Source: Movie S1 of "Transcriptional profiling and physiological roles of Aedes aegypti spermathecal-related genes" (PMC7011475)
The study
The authors compare transcripts in the spermathecae (sperm-storage organs) of virgin and inseminated Aedes aegypti females, choose eight, and knock each down by injecting adult females with double-stranded RNA (dsRNA). They then examine survival, egg laying, eggs, ovaries, spermathecae and stored sperm. Control females receive dsRNA against EGFP.

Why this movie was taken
It is part of the check of the reproductive organs of injected females. It shows an ovary from a female injected with dsRNA against AeSigP-66,427, a putative Na+/Ca2+ exchanger, seven days after a blood meal. In these experiments females were injected in the thorax as young adults, caged with males, then fed on mice. Tissue was dissected and viewed by light microscopy. No fluorescent marker is mentioned, so colours are those of the tissue itself. Single view with no labels, clock or scale bar in the frames seen; frame interval and magnification are not given. No control ovary is included in this movie.

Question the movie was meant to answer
What does the ovary look like seven days after the blood meal in a female given this dsRNA, and what is the state of egg development?

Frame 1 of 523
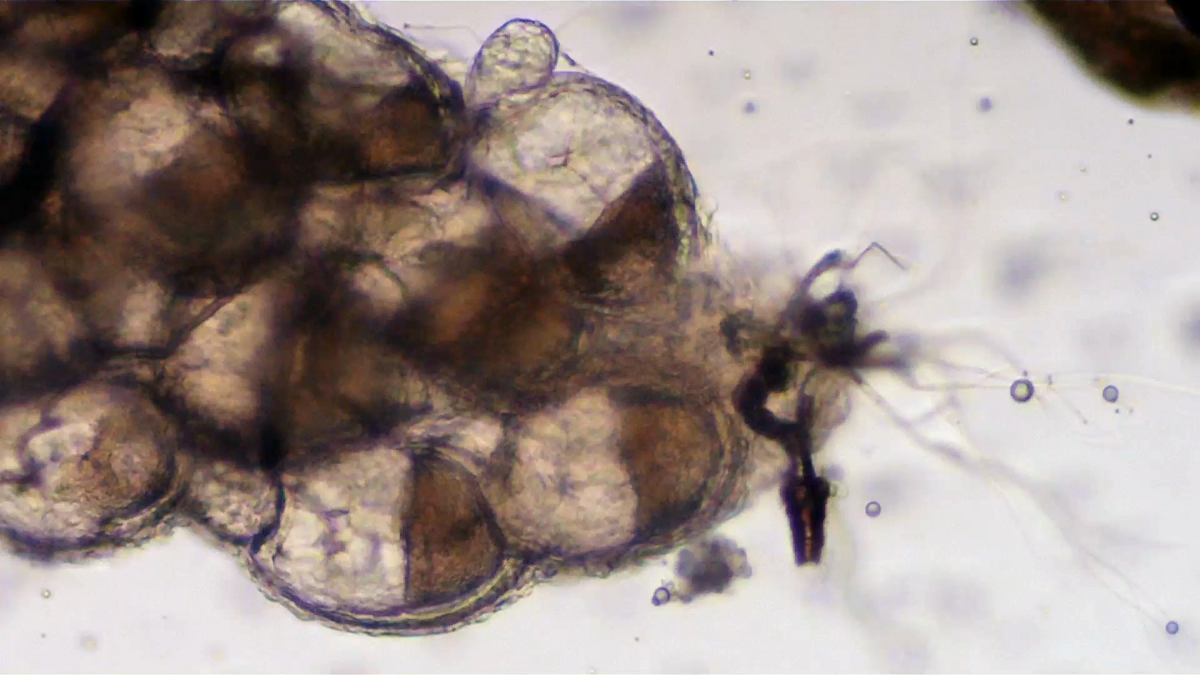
This is an *Aedes aegypti* ovary, a cluster of ovarioles in a thin muscular sheath, supplied with oxygen by tracheae, probably the dark, branching, air-filled tubes at its torn end. In mosquitoes, each primary follicle holds one oocyte and seven nurse cells within a follicular epithelium. A blood meal triggers hormonal signalling that makes the fat body secrete yolk proteins; the oocyte takes these up by endocytosis while nurse cells supply RNA and other cytoplasm. Normally, by about three days, the nurse cells have degenerated and the oocyte is an elongated, chorion-covered egg. The experiment asks whether dsRNA against a putative Na+/Ca2+ exchanger disturbs this, perhaps through calcium balance.

Here, seven days after blood, the follicles are only partway through yolk deposition. They are still rounded, and each clear example is split between an opaque, granular oocyte, dense with yolk, and a translucent compartment where outlines of large nurse cells persist. The small clear body budding from one follicle is probably a younger, secondary follicle. No elongated mature egg is visible in this part of the ovary. These follicles have therefore taken up some yolk without finishing, either because the first batch stalled or because that batch was laid and these belong to a later one. Without a control, an inadequate blood meal or injection stress could also explain a stall, and one frame cannot separate arrest from slow development.

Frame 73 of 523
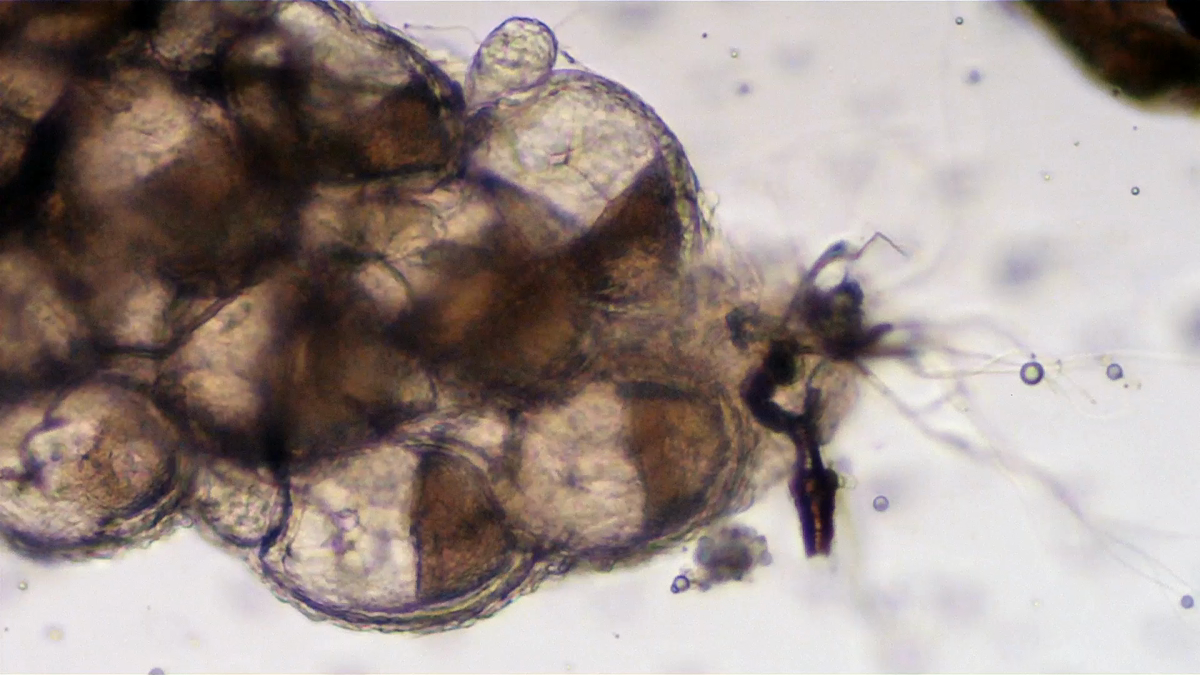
The ovary's torn end rocks gently as one piece while the deeper part of the organ stays still. It turns by about two degrees, peaks near frame 47 and swings partway back. The lower follicles and the torn tracheal end move outward; the upper follicle and its small attached body swing back toward the deeper ovary by about half as much, as the two sides of a hinge would. Follicle dimensions change by only about 1%, so this end tilts without being squeezed.

Droplets pulse almost in step, including some far from the tissue, and others also drift steadily one way, so fluid pushing on the trailing tracheae could cause the rocking. Sheath muscle deeper in the organ could also tilt this end and stir the fluid. In other work, isolated fruit-fly ovaries contract rhythmically by their own muscle (PMC1526757). If muscle drives this movement, it can still cycle calcium despite dsRNA against a putative Na+/Ca2+ exchanger, but whether the rhythm is normal cannot be judged without a control.

The follicles show no developmental change: each yolky oocyte keeps its sharp border with the translucent nurse-cell compartment. The movement tilts follicles without advancing egg development, and does not explain why they appear unfinished.

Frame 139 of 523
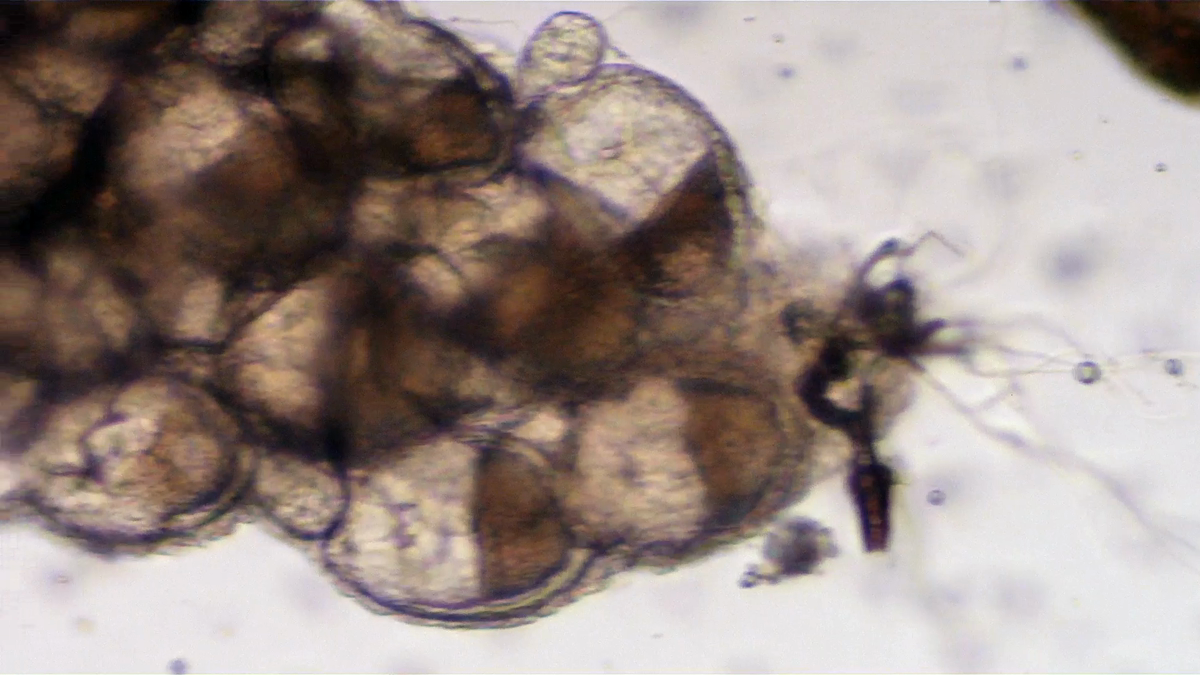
The torn end rocks a second time: it tilts out again, peaks near frame 90 and is almost back at its starting position by about frame 118. The repetition would suit weak muscle contractions, but droplets move in nearly the same rhythm. Some of these touch the trailing tracheal strands and would be carried along, while others lie far out in the fluid, so a pulsing flow remains a real alternative. The large final displacement is not contraction, because the separate tissue and the droplets shift too and the focus changes.

The follicles do not advance. In the clearest ones near the torn end the yolky oocyte spans a little over two-fifths of the follicle's length, beside a translucent nurse-cell compartment. In the related *Aedes triseriatus*, oocytes pass half of the follicle between about 12 and 18 hours after blood (PMC10926484), so this is an early stage for day seven. These could be stalled primary follicles. If eggs had already been laid, the next follicles usually rest with little yolk, but in *A. triseriatus* some begin taking up yolk within a day of laying (PMC10926484), so a second generation is also possible. Stalled follicles can be resorbed, but the intact borders give no clear sign of that here.

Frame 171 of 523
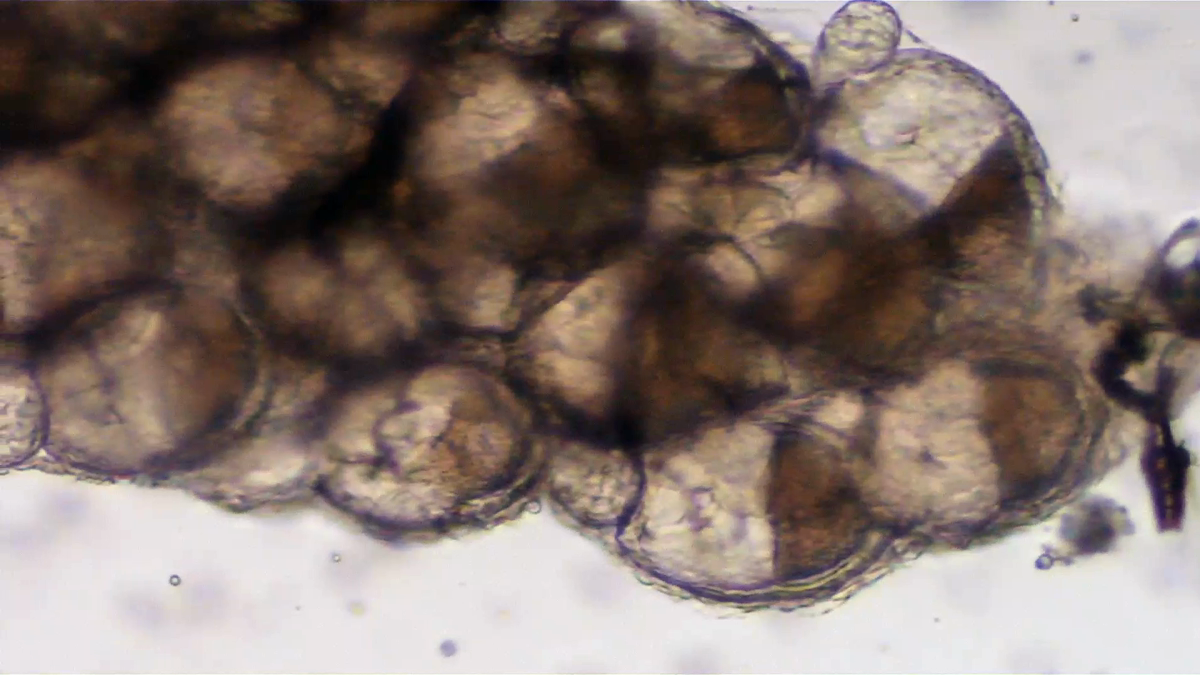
Follicles further along the ovary are at much the same stage as those at its torn end. As the view moves along the organ, a newly exposed rounded follicle shows the same split between a yolky oocyte and a translucent nurse-cell compartment, and still no elongated, chorion-covered egg appears. *Aedes aegypti* primary follicles normally mature almost in step because they share the same circulating hormones and yolk proteins. If these are stalled, a similar halt in many follicles suggests a body-wide limit, such as weak hormonal signalling or poor yolk supply. Injected dsRNA also spreads through the blood, though, so a defect within every follicle fits equally well. A later batch growing together would look similar too.

One lower follicle differs: its yolk is patchy, with an irregular border against rounded clear bodies. This might be early resorption, or only nurse cells seen at an angle.

Most of the movement is the whole specimen shifting. During the pause, the torn-end follicles still creep slightly against the deeper ovary, far less than in the earlier rocking and without a clear return, so this adds little evidence for muscle contraction.

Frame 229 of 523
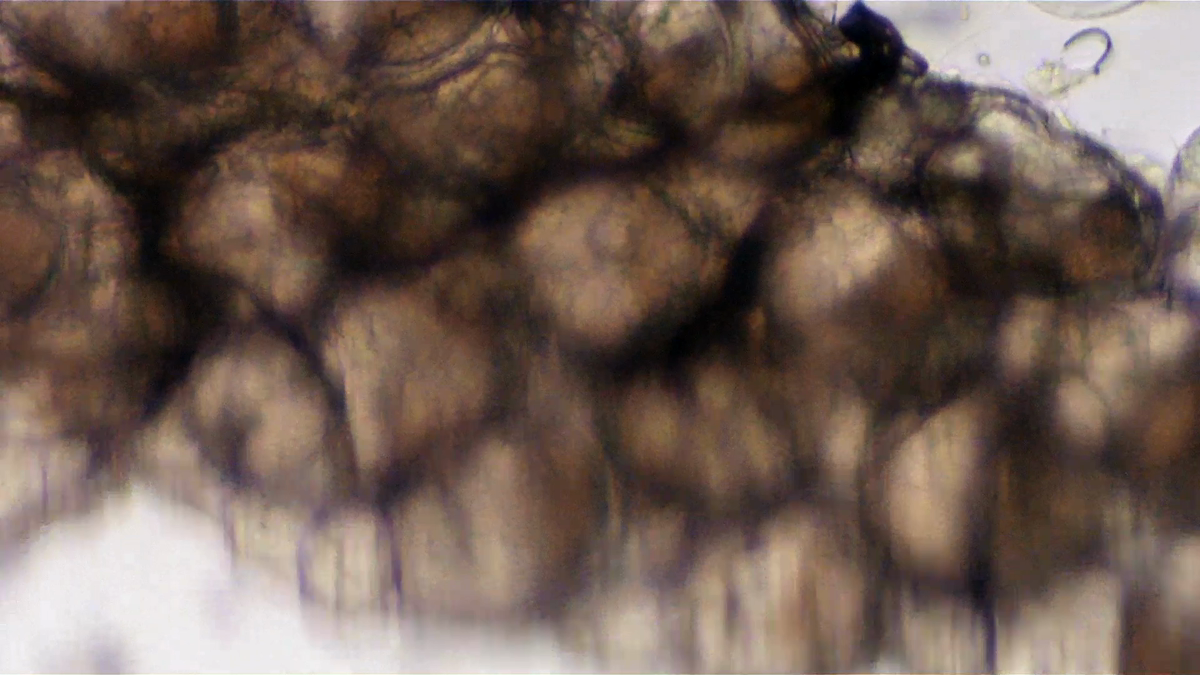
The ovarioles appear to carry a younger generation of follicles behind the larger ones. As the view moves further along the organ, small translucent follicles sit along the ovary's edge between the large ones, the clearest about two-fifths of its neighbour's width, packed with cell outlines and without obvious yolk. In other work on *Aedes*, the secondary follicle separates from the germarium and grows after a blood meal, prompted at least partly by ecdysteroid hormone. If that happened here, part of the hormonal response to blood probably occurred. However, *A. aegypti* ovarioles can hold one or two follicles beside the germarium at different times (PMC9872435), so the presence of small follicles is weak evidence by itself, and poor hormonal signalling, yolk supply or uptake all remain possible.

The larger follicles remain rounded, and no elongated egg appears, although many are too deep or out of focus to stage. The patchy follicle keeps its granular, irregular yolk, so early resorption remains unproven. While the view rests, the tissue shows no clear flexing; later displacement is shared by the whole ovary and gives no new evidence of contraction.

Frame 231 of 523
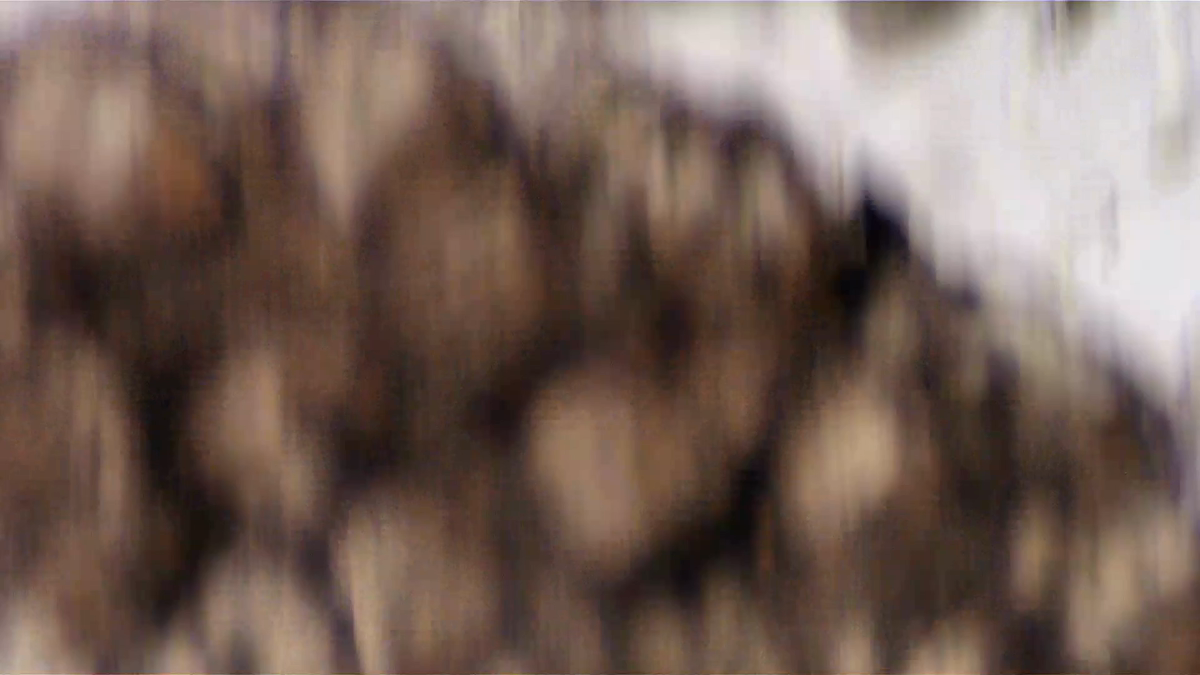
The ovary shows no biological change over these two frames. Its follicles, the dark strand at its margin and the loose debris outside it all travel the same way by a similar distance, with neighbours keeping their spacing. Sheath muscle would shift some ovarioles more than others and would not carry the debris along, so this is the specimen being moved under the microscope, not a contraction.

The follicles that come into view are again rounded and tightly packed, with pale regions beside darker ones, which loosely fits the stalled, half-yolked state seen elsewhere. Some look drawn out, but only along the direction of travel, so they should not be taken for elongated mature eggs. The blur hides the oocyte–nurse-cell borders, so these follicles cannot be staged. Neither early resorption nor the proposed secondary follicles can be tested here.

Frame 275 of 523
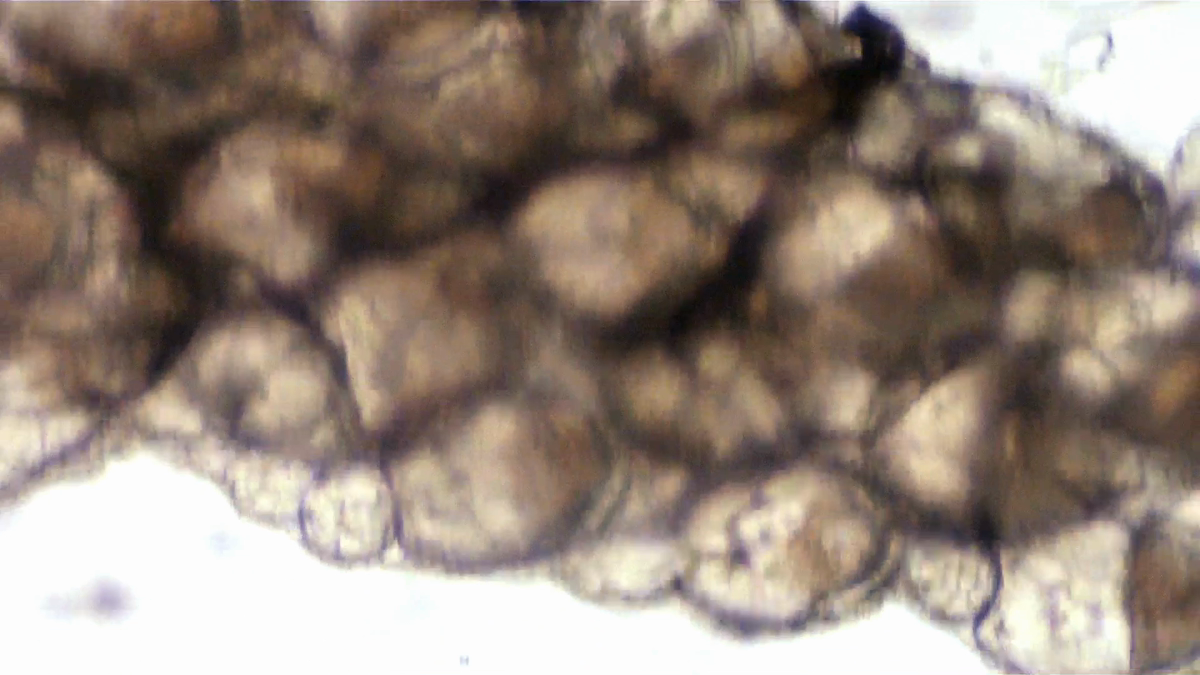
The ovary's follicles are at a similar stage on both sides of its width. The view crosses to the opposite margin, where large rounded follicles show the same split between a translucent compartment and a yolky oocyte, and then returns to the first margin, where one follicle has a nearly straight border between the two. The balance varies, and some follicles look mostly translucent, so the state is broad but not perfectly synchronous. That suggests follicles that took up yolk at slightly different rates, although viewing angle also alters the apparent proportion.

Beyond the opposite margin lies more ovarian tissue, touching this one through pale, thin material. It holds similar rounded follicles and shows no elongated egg, so it is probably the paired ovary, though a fold of this one is possible. Dark, branching strands, probably tracheae, spread over follicles at the margin between them.

Small, clear follicles without obvious yolk sit between the large ones along the first margin. One larger follicle has dark specks in its pale compartment; these could be early nurse-cell breakdown or simply overlying material, so resorption stays unproven.

The follicles keep their spacing as debris moves with them, so there is no new sign of contraction.

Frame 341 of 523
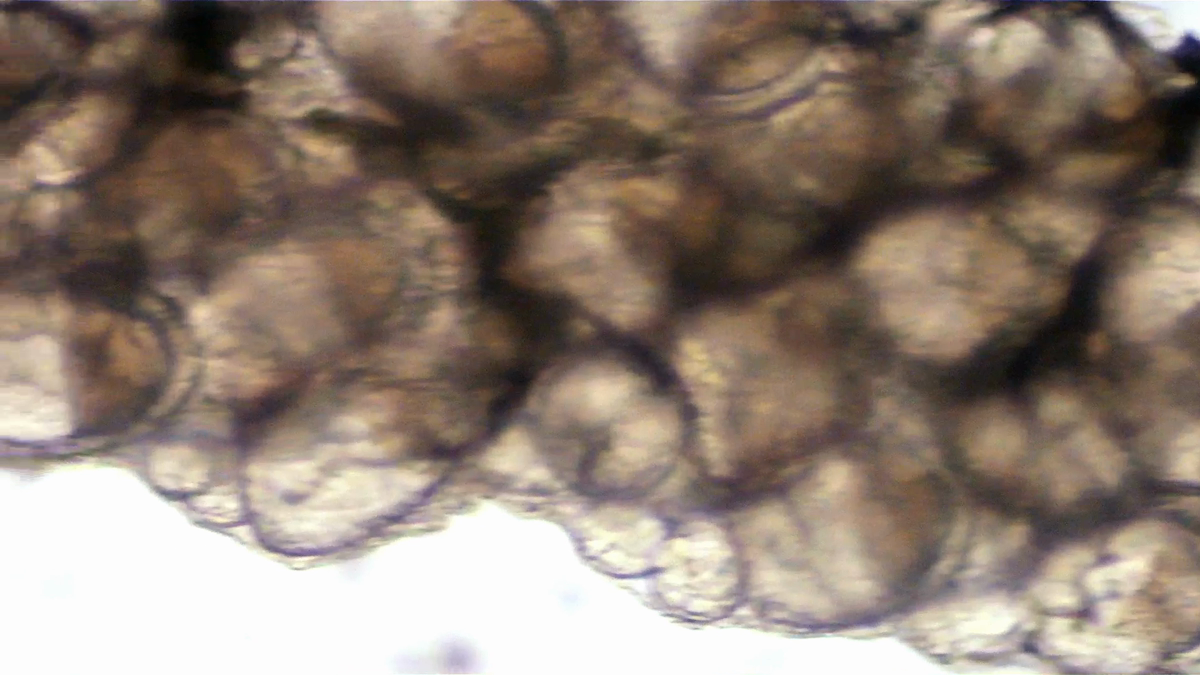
The follicles have kept their normal polarity even though yolk filling looks unfinished. Along the ovary's free edge, several oocytes lie at the same end of their follicles, with nurse cells at the other, and the newly exposed follicles repeat this. In insect ovarioles the oocyte faces the oviduct and younger follicles form beyond the nurse cells. The small clear follicles here mostly sit beside their neighbours' nurse-cell ends, and one in sharper focus is packed with cell outlines but no obvious yolk. That strengthens the secondary-follicle interpretation, although individual ovarioles cannot be traced.

Yolk content still varies: one new follicle has a sharply bounded oocyte, while its neighbour is mostly translucent. The dark specks noted at frame 275 now look more like gaps between rounded clear bodies, probably nurse cells, so they are weaker evidence of breakdown.

No mature egg appears. While the view rests, one deeper follicle slides very slightly past its neighbours as the focus drifts; this is too small and one-way to count as contraction. The later shift is specimen movement.

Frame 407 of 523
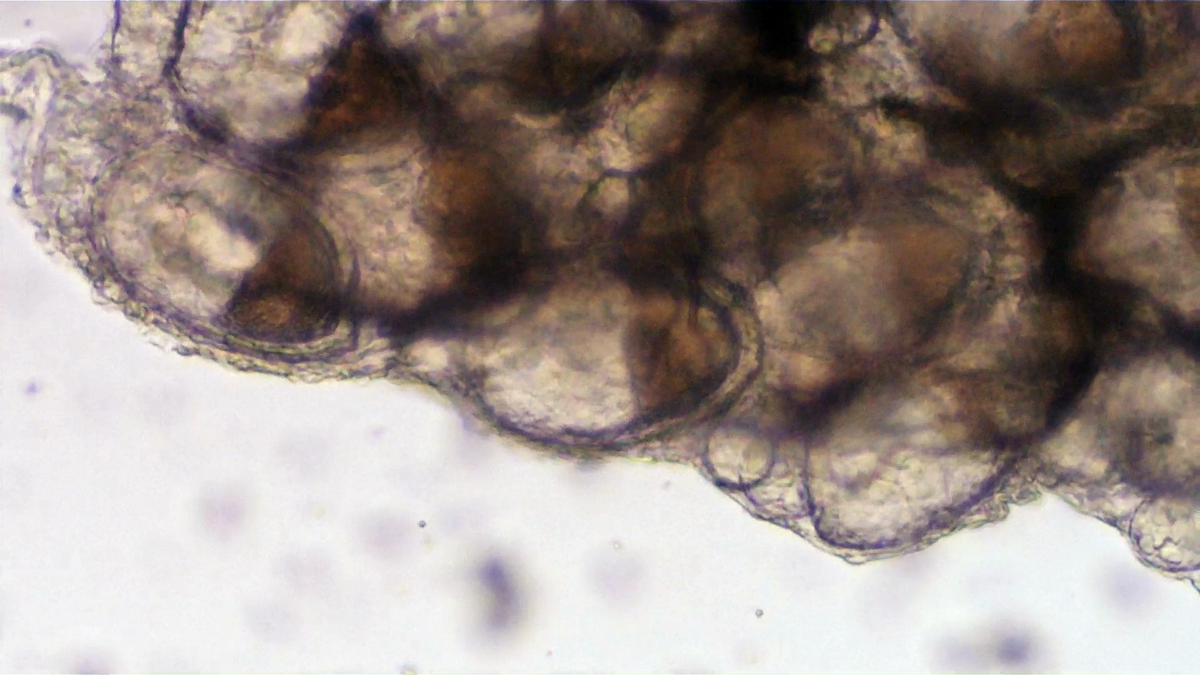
The ovary's halt in yolk filling extends to this closed, rounded end, where the newly exposed follicles also stopped early. In the clearest ones the yolky oocyte is a compact cap filling only about a third or less of the follicle, against a sharp border with a much larger translucent nurse-cell compartment. The oocytes lie on the side away from the tip, nurse cells toward it, which strengthens the case for preserved polarity and would fit an oviduct lying further along the organ.

Smooth, continuous layers surround these follicles, probably follicular epithelium within ovariole sheaths, under a cellular outer covering. That argues against advanced resorption. Nurse-cell outlines are faint in the tip follicle, however, and its compartment has a bright patch beside a dark one, so early breakdown or gaps between cells are both possible.

No elongated mature egg appears. Once the view settles, the follicles keep their spacing and barely shift with the debris, so no contraction is evident.

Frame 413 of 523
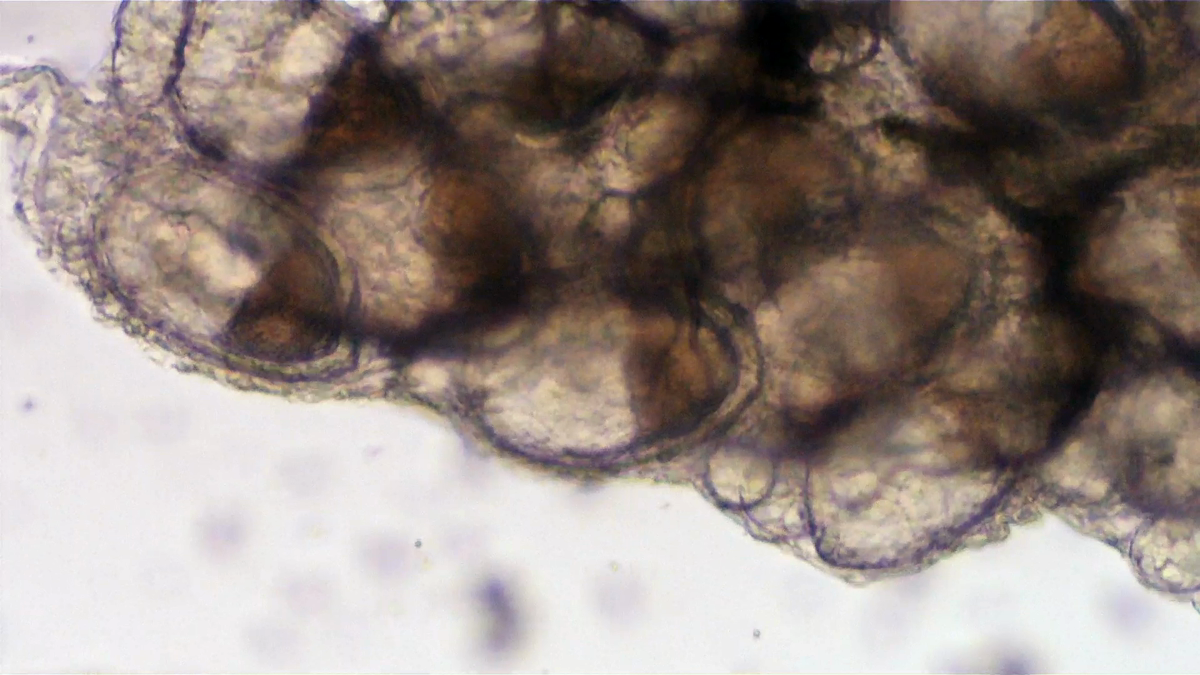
The ovary shows no biological change over this short interval: its closed end holds the same half-yolked follicles, and no elongated mature egg comes into view. The tissue and the free debris move the same way by similar small amounts, and the focus shifts slightly, so the movement is probably of the specimen and gives no new evidence of sheath contraction.

The follicle behind the tip is now slightly easier to read. Its oocyte appears as a rounded, granular yolk mass, bordering a translucent compartment with a fine pebbled texture. That pebbling is much finer than the nurse cells should be, so it is probably follicular epithelium seen face-on over them. If so, the follicle's covering is still in place, which again argues against advanced resorption. The oocyte looks lighter than before, but so brief a change with shifting focus should not be read as yolk loss. The tip follicle keeps its bright and dark patches, leaving early nurse-cell breakdown unresolved.

